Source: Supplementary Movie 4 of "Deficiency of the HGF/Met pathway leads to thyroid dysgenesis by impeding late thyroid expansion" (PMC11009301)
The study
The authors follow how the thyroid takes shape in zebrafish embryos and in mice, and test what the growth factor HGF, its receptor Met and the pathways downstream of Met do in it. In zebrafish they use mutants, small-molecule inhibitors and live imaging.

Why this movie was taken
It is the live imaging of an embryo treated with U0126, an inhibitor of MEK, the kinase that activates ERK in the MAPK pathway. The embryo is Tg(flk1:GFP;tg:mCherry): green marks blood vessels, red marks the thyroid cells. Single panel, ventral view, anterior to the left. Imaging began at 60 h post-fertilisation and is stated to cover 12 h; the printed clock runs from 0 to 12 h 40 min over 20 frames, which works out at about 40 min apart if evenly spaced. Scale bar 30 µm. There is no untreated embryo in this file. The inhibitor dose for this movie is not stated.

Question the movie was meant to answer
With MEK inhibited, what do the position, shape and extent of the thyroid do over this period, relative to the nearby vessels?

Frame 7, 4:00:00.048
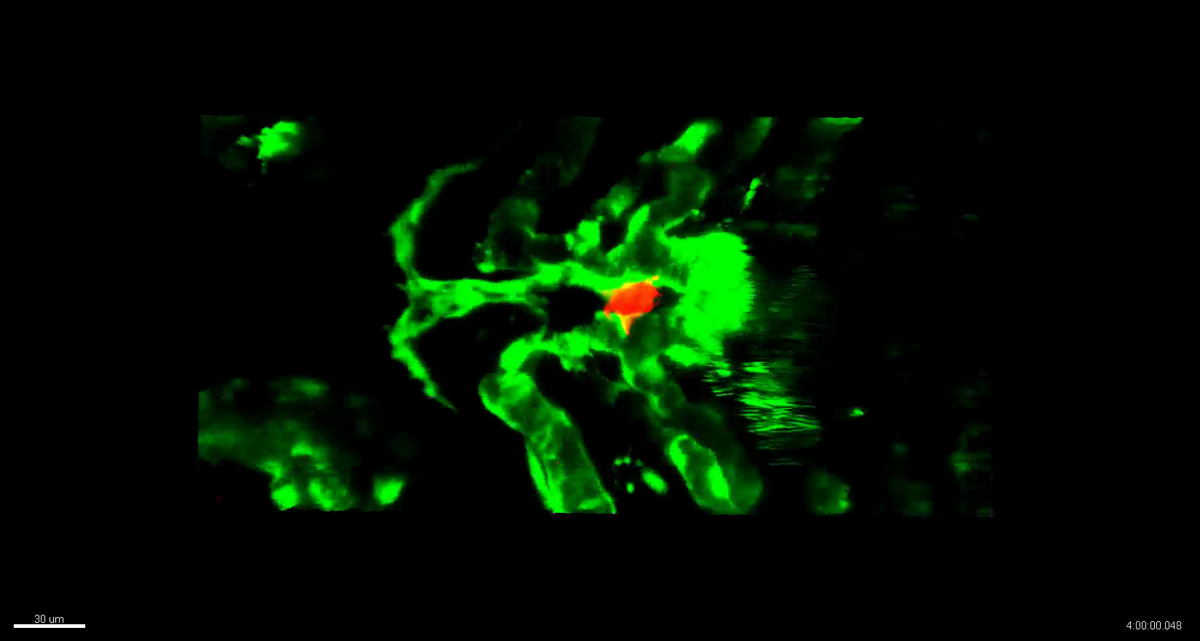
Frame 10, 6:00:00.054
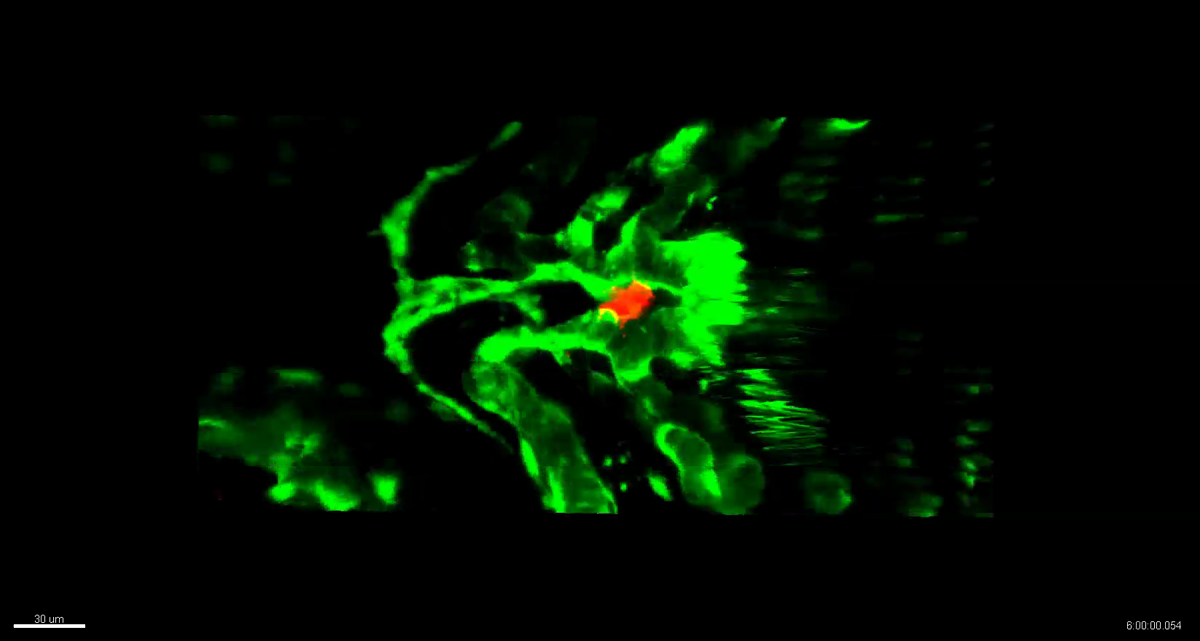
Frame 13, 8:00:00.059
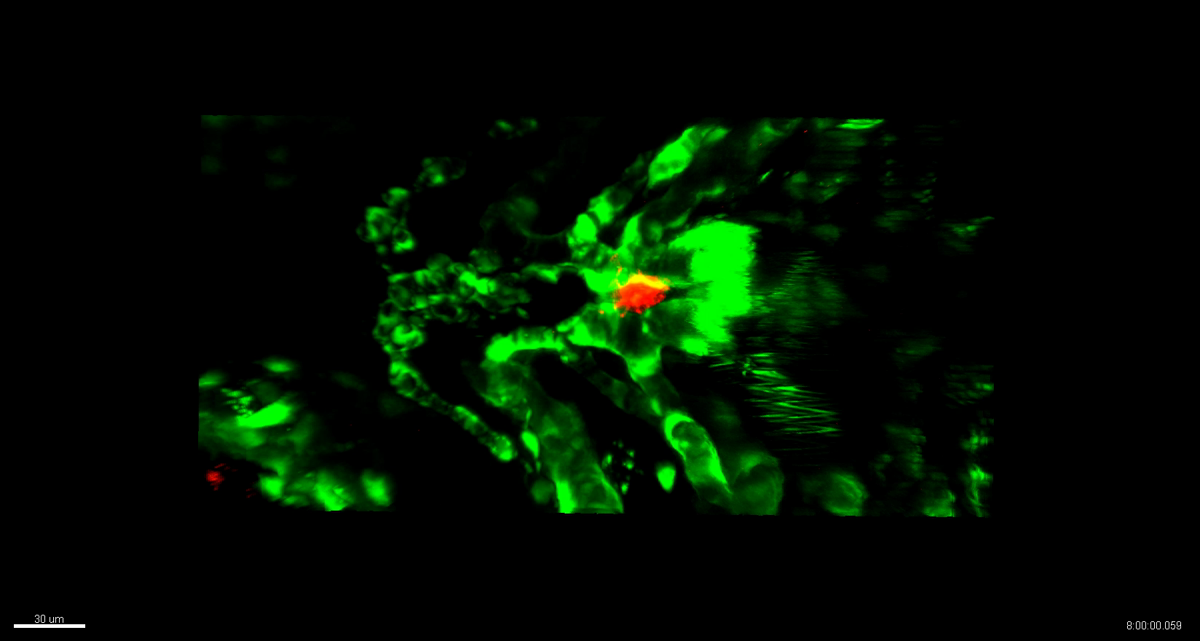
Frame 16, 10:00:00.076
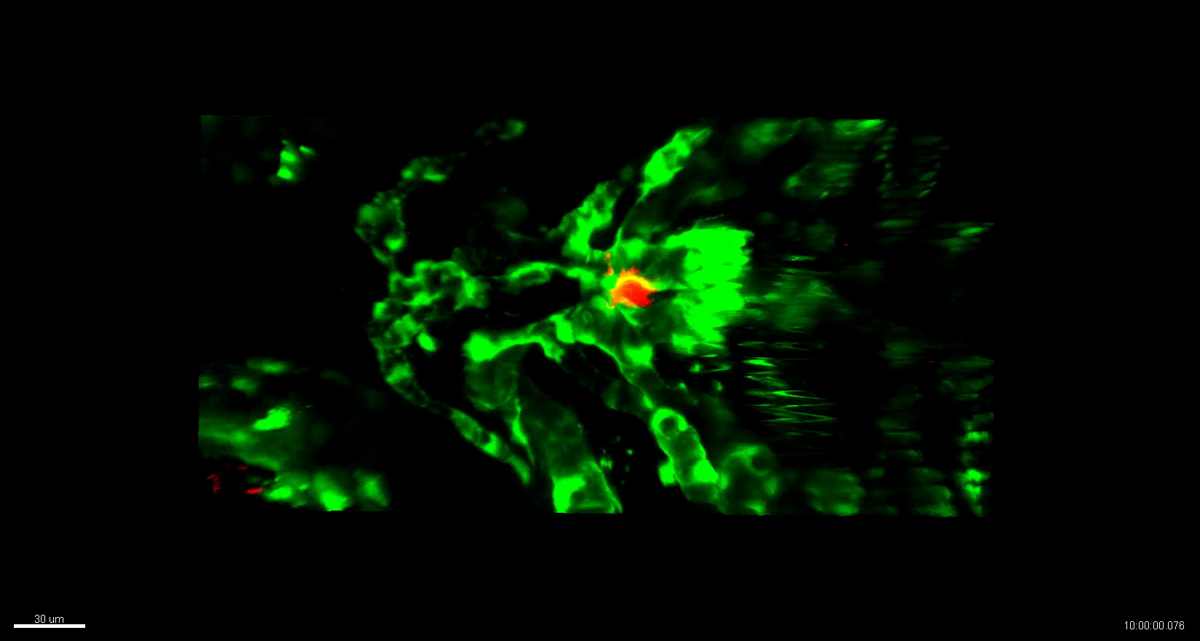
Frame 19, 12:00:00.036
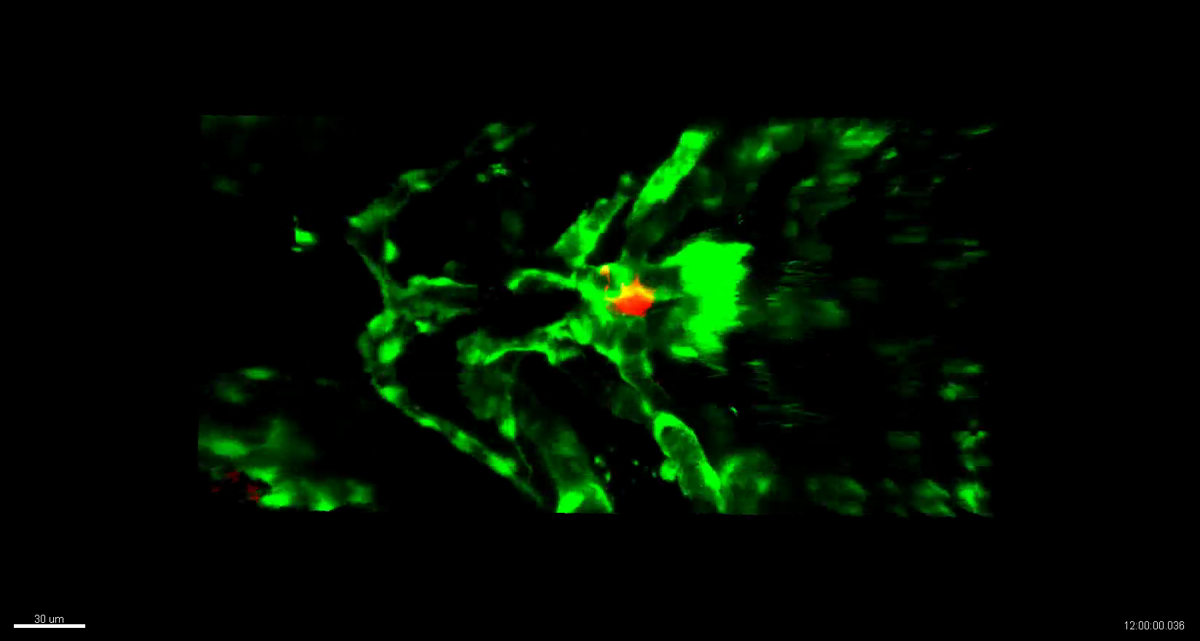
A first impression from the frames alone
A whole vessel tree turns into chains of ring-like bodies within about 80 minutes, then partly rejoins on the same path. Frames: the trunk and forks are smooth at 6:40, beaded at 7:20 and broken into hollow-looking bodies at 8:00, while most wider arch vessels keep their walls. By 9:20–10:00 many of the bodies are joined again along the old path. Established: pruning usually removes a branch locally, and dead cell fragments do not rebuild a wall. Inference: lumens could have swollen into separate compartments after a pressure or flow change, or endothelial cells could have rounded reversibly, perhaps because the newest vessels need MEK–ERK to hold their junctions. Phototoxicity and drug toxicity also fit.

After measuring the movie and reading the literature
Throat vessel breaks into bubbles, partly re-forms
In the one zebrafish embryo filmed with a MEK inhibitor, a growing forked throat vessel changed within 40-80 minutes from smooth cords into clusters of rings about 9-10 micrometres wide, then partly re-formed along its two branches while its base separated from the main artery; whether this is a lumen opening or a cell injury that heals is not settled.

Two limits come first. This is one event in one embryo, and the other three movies carry no vessel label. My direct test for a hollow tube at the end did not support one, although the test was weak.

The forked vessel ahead of the thyroid is probably the first arch arteries and their midline stem (inference; Supplementary Fig. 5B). For 6 h 40 min its branches lengthen as bright, mostly solid-looking cords. In one 40-minute step the trunk and both branches change. Correlation between neighbouring frames falls to 0.60 from 0.84-0.91, against 0.84 for the heart and arch region. Pieces go from 7 to 20 to 26, rings from 6 to 11 to 17. Reference vessels do not follow, except that the adjacent lower arch roughens mildly. Drift, saturation and gain do not explain it. The first reader's observation stands.

Recovery is partial. Rings fade by frame 20, and the branches look continuous but dim by eye. At a fixed threshold the tree stays in 18-24 pieces. The stem's link to the ventral artery weakens from frame 9 and is gone by frame 19.

Sections with two walls rise at the ring stage: 32-47 of about 120 in the lower fork and 20-45 of 83-109 in the upper. They fall to 7-21 of 121 and 4-19 of 87-115 afterwards. A wide arch with a lumen scores only 4-31 of 85, so projection hides many lumens. Late branch widths overlap early ones. The hollow stage is therefore seen; a lasting tube is not shown.

Discontinuous lumen opening remains slightly ahead (about 40%), because the vessel was growing, kept its path and re-formed. Reversible swelling from drug, light or mounting is nearly as likely (about 35%): onset was abrupt, green fell 31% in one step, and fragments left. Whole-heart arrest is unlikely as the trigger, since motion stripes persist through frame 16, but local flow is unmeasured. A role for MEK is untested.

The source paper uses the movie only for thyroid position; neither its text, Figs 4 and 5, nor the supplements checked mention the vessel event, and no dose is given for the movie. Its wild-type image at 72 hpf also shows separate aa1 segments, so detachment may be normal.

The nearest opened paper shows isolated luminal pockets in rasip1 mutants, with wild-type trunk lumens continuous within 30 minutes. What remains new is one whole pharyngeal tree entering a ring stage together. Membrane and junction reporters, a blood tracer and a death marker every few minutes, with vehicle and imaging-only embryos, would decide.

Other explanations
(1) Reversible endothelial swelling or blebbing from drug, light or mounting stress, about 35%: FOR abrupt, nearly synchronous onset; 31% green loss in one step; fragments leaving; hollow sections only while rings exist. AGAINST confined mainly to one tree. Not tested: imaging-only and vehicle embryos. (2) Local flow or pressure loss as the base detaches, about 12%: FOR base thinning starts at f9, before rings. AGAINST whole-heart arrest is unlikely, as motion stripes persist at f12-16 and fall at f17-19, after onset. Local flow is not measured; it could also be the trigger of either reading above. (3) Endothelial death with partial replacement, about 10%: FOR fragments, lasting base loss, tree still 18-24 pieces late. AGAINST branches re-form in place within 2-4 h. (4) Display, focus or projection artefact, about 3%: AGAINST stable controls, few-px drift, low saturation; raw z-stacks are not available.

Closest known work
Nearest opened: PMC8380458. Zebrafish rasip1 mutants form isolated ectopic luminal pockets; wild-type trunk lumens become continuous within 30 min. Same: separate hollow compartments along a vessel. Differs: trunk vessels, mutant, tracer and junction markers proved the pockets; here they are unproved. Left as new: a whole pharyngeal tree entering a ring stage in one step, in one MEK-inhibited embryo. PMC7603353 (opened): pressure-driven blebs in lumenising and Marcksl1-high vessels, reduced by slowing the heart; differs in overexpression and vessel. PMC10110397 (opened): kugeln, transient spheres said to be only on cerebral vessels; MEK inhibitor tested on eng mutants; here whole walls become rings. PMC6889172 (opened): vessel regression with about 65% endothelial death in cds2 mutants; no re-forming in passages read. PMC8091578 (opened): same double reporter 48-120 hpf; no ring stage in passages read. PMC6680135 (kugeln): not available. PMC11564304: abstract only.

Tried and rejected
Rejected: global gain or focus change, drift, saturation hiding earlier beads, whole-heart arrest as trigger. Withdrawn from my first draft: that the branches are shown to become hollow, wider tubes. A check's clear two-wall profiles are at f14 and f16, inside the ring stage; f18 has a shallow dip; the printed f20 line is one rising flank cut off at the line end. In a check, centre/max below 0.7 was 0 of 18 lower and 0 of 18 upper lines at f6-11, and 13 of 20 lower and 8 of 19 upper measured lines at f14-20, but this ratio also falls with a one-sided bright body. A check, the fuller count, did not support a lasting tube. Septum counts along the axis were uninformative (lower fork 1-6 throughout). Also uninformative: Euler hole counts, fixed cross-sections on a moving vessel, fixed-column trunk widths contaminated by neighbours.

